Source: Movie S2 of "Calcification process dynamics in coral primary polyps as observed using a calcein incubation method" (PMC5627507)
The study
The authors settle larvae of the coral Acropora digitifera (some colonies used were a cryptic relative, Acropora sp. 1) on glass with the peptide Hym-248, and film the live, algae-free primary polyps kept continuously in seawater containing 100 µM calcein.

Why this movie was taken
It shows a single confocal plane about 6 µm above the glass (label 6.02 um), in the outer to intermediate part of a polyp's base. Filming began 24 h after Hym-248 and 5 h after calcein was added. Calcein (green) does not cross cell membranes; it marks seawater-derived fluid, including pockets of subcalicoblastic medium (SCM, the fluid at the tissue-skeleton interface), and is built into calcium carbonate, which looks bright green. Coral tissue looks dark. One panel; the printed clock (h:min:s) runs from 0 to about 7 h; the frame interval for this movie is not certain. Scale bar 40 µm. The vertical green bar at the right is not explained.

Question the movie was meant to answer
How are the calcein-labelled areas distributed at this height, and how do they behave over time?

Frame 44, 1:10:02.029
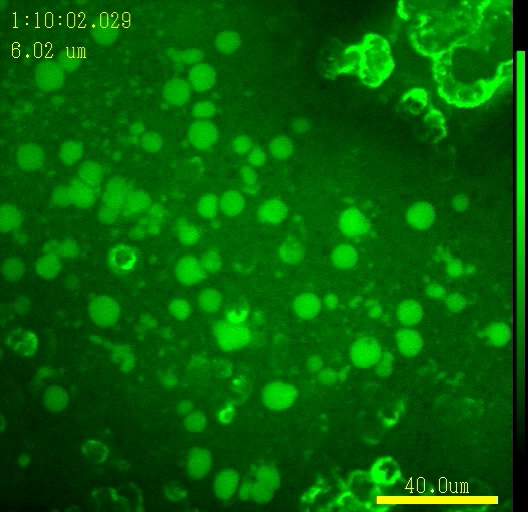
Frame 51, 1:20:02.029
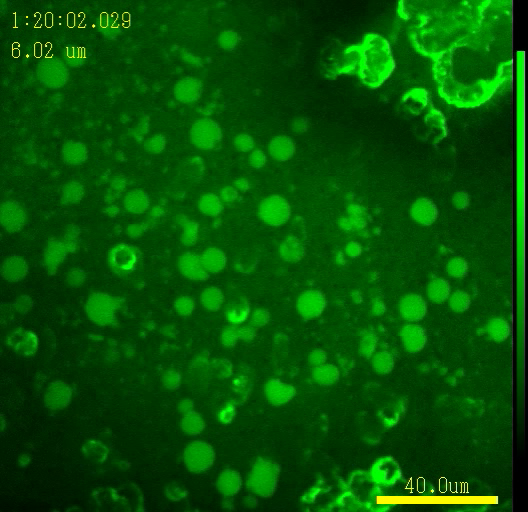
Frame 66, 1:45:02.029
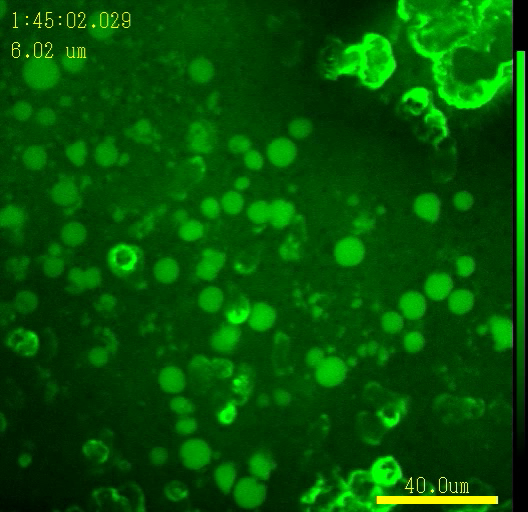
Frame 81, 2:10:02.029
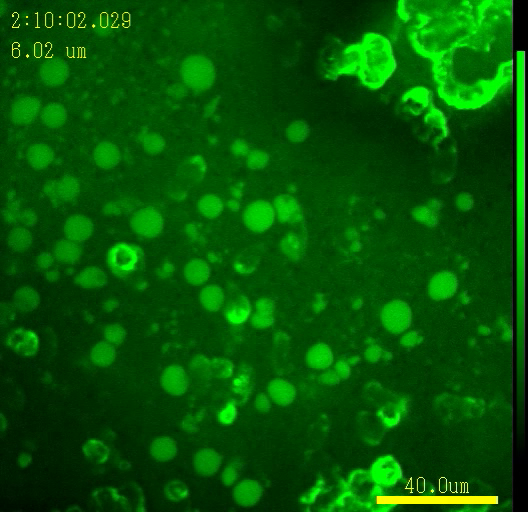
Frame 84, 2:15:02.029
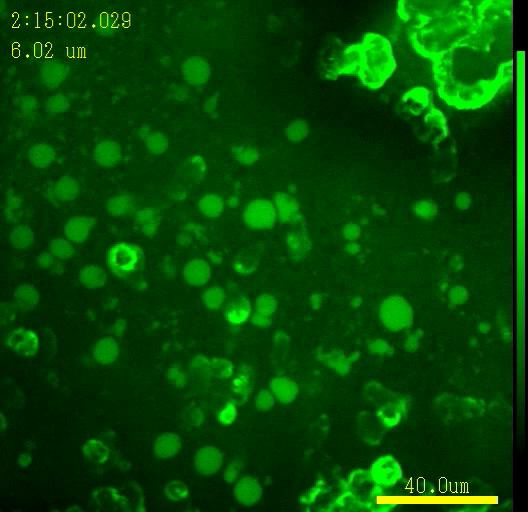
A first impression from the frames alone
Reversible break-up: pockets become clusters of small bodies that re-form one pocket nearby. Frames: the group right of centre goes from an approximately 11 µm body (1:10) to a cluster (1:20) and a partly regathered body (1:30). At 4:55 a ring-like group of small bodies sits where a sphere was, and by 5:20-5:30 two smooth bodies are there again. Clusters stay together rather than scattering. Inference: fragments may remain in one cell or be tethered, giving a fission-fusion cycle. Alternatively, one continuous lobed compartment is being folded by surrounding cells, so that a single plane only appears to show fragments. The second possibility would mean no membrane fission at all.

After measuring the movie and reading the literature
Coral fluid pockets grow slowly, vanish suddenly
In one living baby coral, fluid pockets about 6-12 micrometres wide near the forming skeleton grew over tens of minutes, and 32 of 849 pocket observations were followed by loss of over half the signal within five minutes (1 of 845 when played backwards), so the "contraction" the authors already showed is mostly one-way and not a reversible splitting and re-joining.

Two things cannot be tested here: whether the small bodies are separate vesicles, and where the fluid goes. The movie is one plane, every 5 min, with no membrane marker.

The first reader saw fluid pockets become clusters and then smooth pockets again, and suggested reversible fission and fusion, or one folded compartment. The images are real: 85 distinct pictures with stable crystals. The named pocket swells until 1:10, is a lobed cluster at 1:20, partly regathers by 1:40 and fades; its neighbour grows, is lost by 1:55, and a new sphere then grows. The 4:55 ring and later smooth bodies are also there.

Across the field the process is not reversible. In S2, 32 of 849 steps from a smooth pocket lost over half the signal, against 1 of 845 played backwards. In S1 it was 420 of 5077 against 154 of 5116, a weaker bias in a coarser movie. Pockets drifting passively through the plane would enter and leave equally suddenly.

The signal is mostly not kept: a median 0.28 remains around the site. I tested whether a neighbour simply swallowed the pocket. In 30 of 32 events neither an adjacent body nor the surrounding ring took up half the loss. Small bodies double over control, stay within 5 µm and fade by about 40 min, but three or more were present in only 10 of 32. So clustering without scatter is confirmed, and is not the usual result.

Some measurements speak against a simple fill-and-empty account. The 4:00-5:30 group kept its signal while it regathered, which suits the first reader better. Regrowth at the same site was 14 of 29 against 30.5% at matched sites, a weak preference, so a repeating cycle is not shown. Fluid pushed to another height would look like loss.

The best account is slow growth and abrupt in-plane collapse of single pockets, with lobed remnants; cause and destination are untested.

The paper already reports this as contraction and expansion, or periodic pulsing, and Fig. 3B is this group, including the cluster. Figs 1, 2 and 4 and the supplements do not add to it. The nearest behaviour I opened is the zebrafish endolymphatic sac, which inflates slowly and deflates rapidly every 0.3-4.5 h; Hydra spheroids do likewise. What remains new is modest: the measured one-way asymmetry in coral pockets. Fast stacks with a membrane dye would decide the rest.

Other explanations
1. Reversible fission-fusion with conserved content (about 10% as the main process). For: clusters stay together, two regather (1:20-1:40; 4:55-5:20), and the second kept its signal. Against: 32 vs 1 time asymmetry; median local signal 0.28 after collapse; three or more spots in only 10/32.
2. One lobed compartment folded or squeezed by cells and only seeming to fragment (about 20%; may coexist). For: lobes stay adjacent; stacks show pockets several µm tall. Fluid pushed to another height would look like loss here. Cannot be excluded without time-resolved stacks.
3. Intact pockets moving through the plane (about 8%). Against: passive wandering predicts equal sudden entries and exits. Directed movement (slow in, fast out) is not excluded.
4. Fusion into a neighbour read as collapse (about 1%): run as a test, explains at most 2/32.
5. Focus, bleaching or repeated frames (about 1%): asynchronous events, intact neighbours, stable crystals.

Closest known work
PMC5627507 (opened, source): same group and movie, called contraction and expansion; no rates or asymmetry. PMC6008045 (opened at passages; zebrafish endolymphatic sac): slow inflation and rapid deflation every 0.3-4.5 h, with a breach of the barrier; nearest in behaviour and time scale, but one organ lumen measured in 3D with a shown valve. PMC8664257 (opened at passages; Hydra): inflation to rupture then deflation, in a whole spheroid. PMC10656516 (opened at passages): microlumens in lipid vesicle adhesions that grow, fuse or collapse; a model system. PMC5241827 (opened at passages; same species): acid-induced oscillations of fluid pH, not pocket size. PMC3103511 (opened at passages; Stylophora): calcein under lifted epithelium, no dynamics in passages read. PMC7032929 (opened at passages): macropinosomes of 350-600 nm in coral cells, far smaller. LEFT AS NEW: only the measured one-way asymmetry, and the poor conservation of in-plane signal, in coral pockets.

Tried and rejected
First object-overlap classifier: found only one "cluster" event and no re-forming from clusters, missing ones visible by eye; counts dropped. Nearest-neighbour tracking: swapped neighbours, so no cycle lengths are reported; half of complete tracks reached near-maximum size by 0.43 of their life, and tracked steps (growth 0.51 µm, shrinkage 0.40 µm median) show no asymmetry because collapses end the tracks. Loose S1 detector: 945 vs 525, picked up dim texture; a stricter one replaced it. Aligned averages are selected on a drop and describe shape only. Whole-field signal in the window of a check declined somewhat over the hours, so comparisons are local and short.

